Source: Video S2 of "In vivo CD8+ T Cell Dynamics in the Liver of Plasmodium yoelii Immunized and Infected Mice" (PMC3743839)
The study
The authors use intravital confocal microscopy of the exposed liver in anaesthetised mice to follow CD8+ T cells in naïve mice, in mice immunized with attenuated malaria sporozoites, and after transfer of T cells into infected mice.

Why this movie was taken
It is one of a set comparing CD8+ T cells in naïve and immunized livers. This BALB/c mouse was immunized intravenously with Pyfabb/f(−) sporozoites (genetically attenuated P. yoelii that arrest late in the liver stage), given as one dose and two boosters, and imaged 2 weeks after the second booster. CD8+ T cells are labelled with injected anti-CD8a-PE antibody (green), hepatocyte mitochondria with MitoTracker (red), and nuclei with Hoechst (blue). Single panel, a 3D projection of Z-stacks repeated over time. A colour bar marked "Time" is at lower left. The clock reads 14 min 0.8 s in the last frame; in the first frame it is overprinted and unreadable. The frame interval is not stated. Scale bar 20 µm.

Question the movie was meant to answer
What shape do CD8+ T cells have in the liver of an immunized mouse, and do they move, and if so how?

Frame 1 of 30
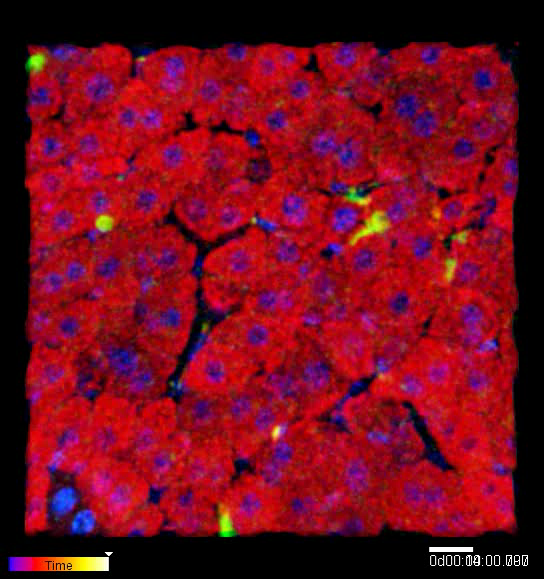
The liver's plates of hepatocytes are threaded by sinusoids, narrow blood channels whose fenestrated lining lets T cells probe the hepatocytes. Malaria sporozoites develop inside hepatocytes, so CD8+ T cells must find the few infected ones by recognising parasite peptides on MHC class I. In other work, immunization with attenuated sporozoites leaves effector and memory CD8+ T cells in the liver, and the resident ones patrol the sinusoids (PMC10839007). This movie asks what shape such cells take two weeks after the last boost, and whether they crawl, stay put or drift with the blood. The time marker stands at the end of its bar, so this opening image is the final time point shown out of order.

Most hepatocytes look metabolically active: MitoTracker, whose uptake depends on mitochondrial membrane potential, fills their cytoplasm, and several have two nuclei. One binucleate cell near a corner has little MitoTracker and bright nuclei, so it is probably damaged. The sinusoids are unlabelled clefts, with small nuclei, probably of endothelial or Kupffer cells, along them.

The anti-CD8a-labelled cells are sparse and varied. One is round, about 8-9 µm across; another has a broad body and a tapering tail, about 21 µm long, the polarised form typical of a crawling T cell. Others are elongated beside sinusoidal gaps. The shapes suggest migration, but one frame cannot show movement, and the smallest spots may be cell fragments or antibody taken up by phagocytes.

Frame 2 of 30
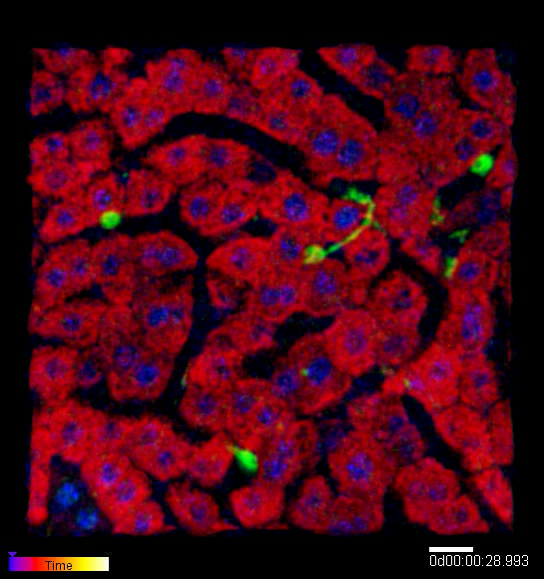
At least one CD8a-labelled cell is stretched far along the tissue in this first view in true time order: a rounded body of roughly 8-10 µm trails or extends a thin process between hepatocytes, and body plus process span about 30 µm up to a forked, branched patch. That suggests a T cell squeezing along a narrow sinusoid. The branched patch may be a second cell, and the far part of the strand may be one of its arms rather than the T cell's own process. Two compact cells, one with a short tail, lie in sinusoidal spaces. A round cell sits against a sinusoid wall, so it is probably adherent. The irregular patches beside sinusoids could be sessile cells or phagocytes holding antibody. A tiny CD8a spot, too small to be a cell, lies alone near a sinusoid junction beyond the stretched cell's body.

The opening image was the final time point, so its narrower sinusoids and different cell positions cannot be compared with this view as 29 s of crawling, arrival or vessel dilation.

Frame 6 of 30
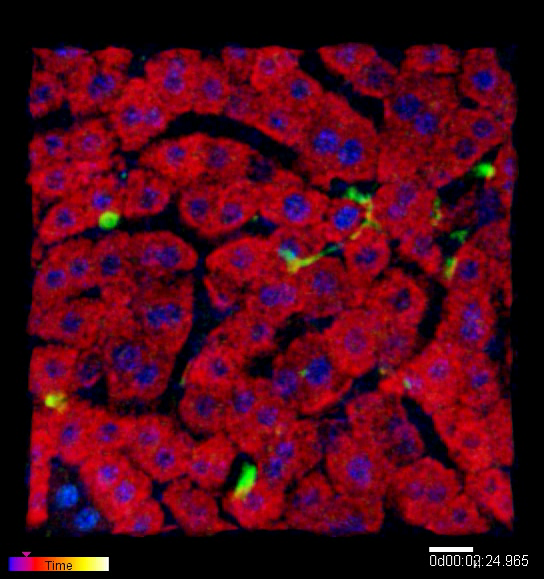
CD8+ T cells in this immunized liver are crawling while their neighbours stay put. Over about 2 min the stretched cell's body advances roughly 11 µm between hepatocytes, about 5-6 µm/min. Its thin process trails behind the body, and its leading end broadens and bends. The branched patch at the far end does not follow, which favours a separate sessile cell, though a tail still anchored there is possible.

The cell with the short tail covers about 10 µm, body first, turning as it goes and lengthening to about 15 µm. Another CD8a-labelled cell enters from the tissue edge along a sinusoid. These speeds are far below blood flow and fit amoeboid crawling: probably actin pushing the front, myosin retracting the rear, and integrin grip on endothelium (LFA-1 on ICAM-1 in other liver studies).

The round cell and irregular patches hold position, so tissue drift cannot explain the movement. The other compact cell mostly changes shape, shifting only about 4 µm.

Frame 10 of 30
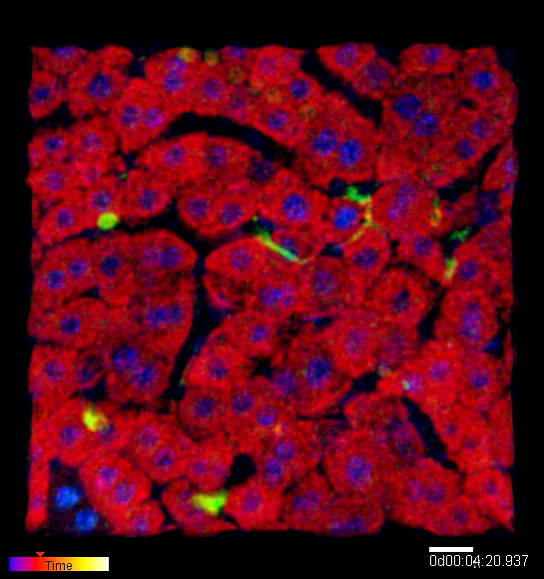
Three CD8+ T cells keep patrolling, now a little faster than before. In about 2 min the front of the stretched cell advances roughly 14 µm. Its body narrows to a 25 µm rod and its thin rear is pulled in, while the branched patch stays behind, further support for a separate sessile cell. The T cell in the wide sinusoid travels about 18 µm into a narrow cleft and turns from a rod into a wedge, probably as its actin-rich front remodels to fit. The cell that entered from the edge of the imaged field covers about 20 µm (10 µm/min).

The compact CD8a-labelled cell beside the far sinusoid disappears within a minute; it probably detached into the blood or left the imaged depth. The depth may indeed be shifting: the open sinusoidal space in view has fallen to less than half of that in the first timed view, while hepatocyte nuclei keep their places, so the vessels need not have constricted. A new row of faint, cell-sized spots spans about 60 µm, each roughly 9-17 µm from the next. This may be one T cell carried by flow and caught at successive Z-slices, though several cells are possible. The round cell remains anchored.

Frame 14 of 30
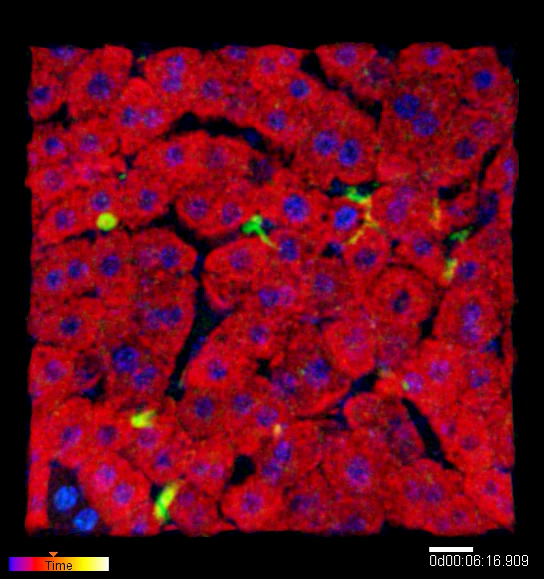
The patrolling CD8+ T cells now differ in pace: two keep crawling, while the stretched cell mainly gathers itself in. Its rear retracts about 16 µm while its front gains only about 7 µm and splits into short lobes near a sinusoidal gap. It has probably slowed to probe a branch, with myosin contraction pulling in the tail. The gap to the branched patch is now over 30 µm, so the two are almost certainly separate cells.

The cell that entered from the tissue edge moves another 22 µm or so and forks at its leading end. The wedge-shaped cell covers about 20 µm, first rounding into an oval, then narrowing into a rod as it turns into a cleft around a hepatocyte. Both travel at 10-12 µm/min, and their shape follows the channel.

The row of faint spots vanished within a minute, which fits passage in blood better than adhesion. The round cell and irregular patches stay fixed.

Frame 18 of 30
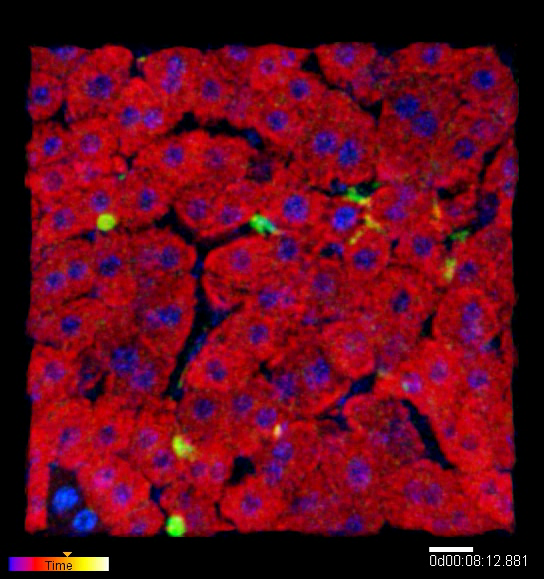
The CD8+ T cells split into a steady crawler, a slower cell and a paused one. The cell that entered from the tissue edge covers about 22 µm around a bend, roughly 10 µm in the first minute and 12 in the second. Its forked end gives way to an elongated body and then a compact one, probably as actin-driven protrusion settles on one path.

The cell in the hepatocyte cleft shifts about 12 µm, from rod to wedge to rounded form; it now meets the edge of the imaged tissue, so its true shape and speed are uncertain.

The once-stretched cell has nearly stopped. It draws in its long tail and its front lobe slips back slightly, leaving a body of about 14 µm with short projections facing the old rear. It may be repolarising to reverse. Parasite recognition could also stop a T cell, but these attenuated parasites have probably been cleared, so a spontaneous pause in patrol is likelier.

The round cell and irregular patches remain fixed.

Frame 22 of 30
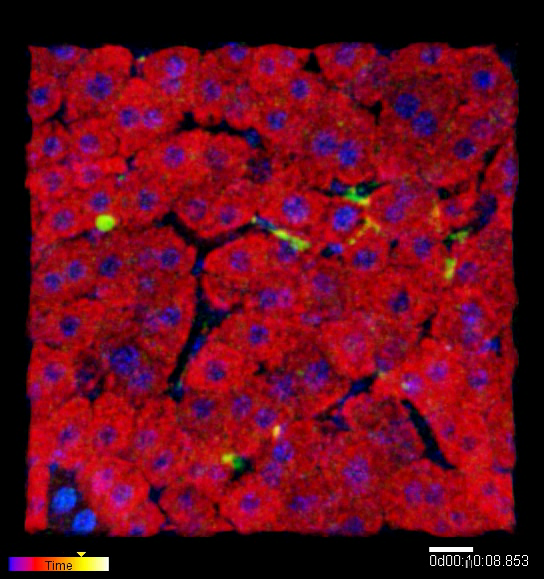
The paused CD8+ T cell has reversed and is crawling back along the track it came from, which supports repolarisation rather than lasting arrest. Its new leading end advances about 8 µm in each minute, toward the branched patch. It first stretches to about 22 µm, then its rear lets go, leaving a body of about 19 µm with much of the CD8a label in a lobed front and its back end about 9 µm from the turning point. Actin protrusion has probably switched to the old rear, while myosin contraction frees the former front. The bright dot left at the turning point is not its tail, because the same dot lay there before the cell arrived; only a faint strand joins the two. Such a reversal would let the cell search the same sinusoid twice.

The steady crawler travels another 23 µm or so at 10-13 µm/min, compact at first, then spanning the mouth of the wide sinusoid where the short-tailed cell sat in the first minutes. Its leading half looks dimmer, perhaps because it lies deeper.

The T cell at the edge of the imaged field disappears within a minute; given its earlier path, it probably crawled out of the imaged volume. The round cell and irregular patches stay fixed, so these changes are not tissue drift.

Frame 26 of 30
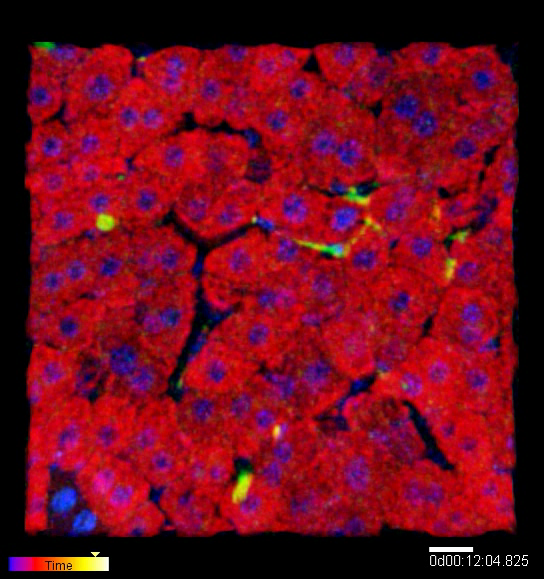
The reversed CD8+ T cell keeps crawling back, showing that repolarisation restored sustained patrol. Its front advances 9-10 µm in each minute and nearly reaches the branched patch, sliding across a nucleus already there, probably of an endothelial or Kupffer cell. Its rear lags at first, moving only about 3 µm so that the body stretches to about 25 µm, and then catches up by roughly 10 µm. Most label sits at the front, as expected if actin pushes ahead and myosin contraction follows once old adhesions release. The small CD8a spot at the turning point stays behind as before.

The steady crawler slows, covering about 5-7 µm as it gathers into a compact body in the wide sinusoid, then about 8-9 µm as it becomes a rod about 16 µm long. It now follows, within about 3 µm and in the same direction, the route the short-tailed cell took nearly 10 min earlier, and takes on much the same rod shape at the same spot. The channel probably both guides the cells and helps shape them.

A new CD8a-labelled cell appears at the edge of the imaged field; one view cannot show whether it crawls. The round cell and irregular patches remain fixed.

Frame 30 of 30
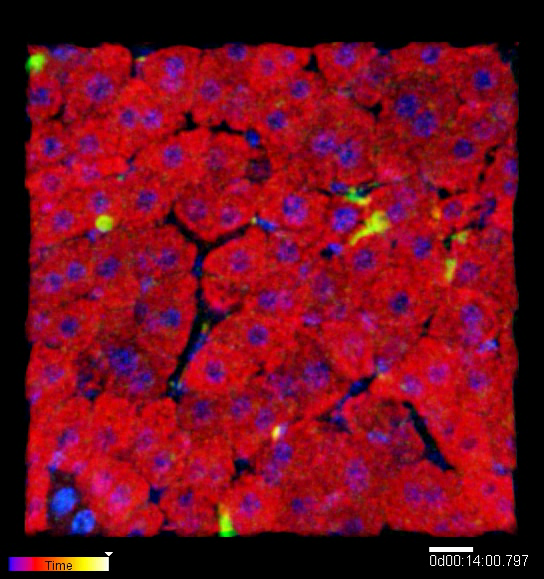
The reversed CD8+ T cell finishes its return and now overlaps the fork of the branched patch. Its body covers about 17 µm in the first minute, its fastest, then only about 5 µm in the second, as it thickens into a broad front with a short tail, about 21 µm overall. The front reaches past the fork along one of its arms, while the patch's upper clump stays in view, unmoved. The T cell may be gripping or probing a cell there, but the overlap hides the fork, so contact is unproven. The nucleus it slid across stays behind, so that belongs to another cell.

The steady crawler moves at about 8-11 µm/min. For the first minute it still follows the earlier cell's route; then, where that cell turned into a cleft around a hepatocyte, this one goes straight on and is cut off by the edge of the field. Two cells thus share one path and part at a junction. The newcomer crosses the corner of the field as a rounded cell about 10 µm long, moving about 6 µm in the last minute, consistent with crawling.

The round cell and other patches stay fixed. This immunized liver thus holds both anchored and patrolling CD8a-labelled cells, the patrollers elongating, pausing and reversing. Without a labelled parasite, the movie cannot show what they recognise.

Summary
In this immunized liver, sinusoids give CD8+ T cells a network of narrow paths along the hepatocytes they survey. Crawling cells probably push forward with actin, retract their rear with myosin and grip the endothelium; in other work LFA-1 on ICAM-1 lets liver-resident CD8+ T cells patrol the sinusoids (PMC10839007). By 2 min 25 s, one T cell is stretched between hepatocytes, another lies in a wide sinusoid and a third has entered from the edge of the imaged field.

The third crawls mostly at 10-12 µm/min until about 10 min, then slows, follows the route the second had taken nearly 10 min before, and reaches another edge by 14 min. The second bends around hepatocytes and leaves view between 8 min 13 s and 9 min 11 s. The stretched cell draws in its tail and forks by 6 min 17 s, pauses near 8 min, is crawling back by 9 min 11 s and overlaps the fork of a fixed branched patch by 14 min. A newcomer appears near the end. A round labelled cell and several irregular patches stay fixed throughout and sideways tissue drift stays under 2 µm, so drift does not explain the movement. The first frame shows the final time point.

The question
The movie answers clearly that some CD8a-labelled cells crawl and that their shape changes as they do. Motile cells are mostly polarised: elongated, forked, wedge-shaped or briefly compact, about 10-25 µm long (frames 6, 14 and 26). They follow sinusoid-like paths, mostly at 5-13 µm/min and up to about 18 in one cell's fastest minute, with a pause and one reversal (frames 14-30), far slower than blood flow. One cell stays round and fixed. In other work, resident memory CD8+ T cells in the liver are amoeboid and crawl slowly, while effector memory cells are rounded and move freely in the blood (PMC7527534), so the crawlers here look more like the resident kind.

The answer is partial in other ways. Only about four cells crawl, edges cut some tracks short, and projection hides depth, so a position inside the vessel is inferred. CD8a alone does not prove T cell identity, since some liver dendritic cells carry it (PMC5809440). In the naive companion movie most labelled cells are rounded and stay in place for 11 min, which fits a difference, but one field per condition cannot show that immunization causes this behaviour.

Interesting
1. The reversing T cell returns to the branched patch beside which it began. It may be a chance reversal in a confined channel or attraction to an antigen-presenting cell. The return is clear; attraction is a guess. Label Kupffer and dendritic cells, compare returns with simulated random patrols, and block chemokine receptors or MHC class I.

2. Two crawlers use the same stretch of sinusoid nearly 10 min apart, in the same direction and within about 3 µm of each other (frames 4-8 and 24-28), then part at a junction (frames 10 and 30). A shared channel, a common cue or blood flow could each guide them. The cell that reverses elsewhere argues that flow does not always set the heading. The shared route is clear; its cause is not, since flow is unseen. Track flow with fluorescent dextran or beads, and block LFA-1 to test adhesion.

3. Open sinusoidal space shrinks steadily from the first minutes, from about 18% of the field to under 2%, while hepatocyte nuclei keep their arrangement. Reduced perfusion or hepatocyte swelling could do this and might affect crawling. A shift in imaged depth is likelier, because small nuclei and fixed CD8a spots brighten along the vessels, and the companion movie of a Py-RAS immunized liver also loses dark space over time. Image a plasma dye through fixed depths while monitoring blood flow.

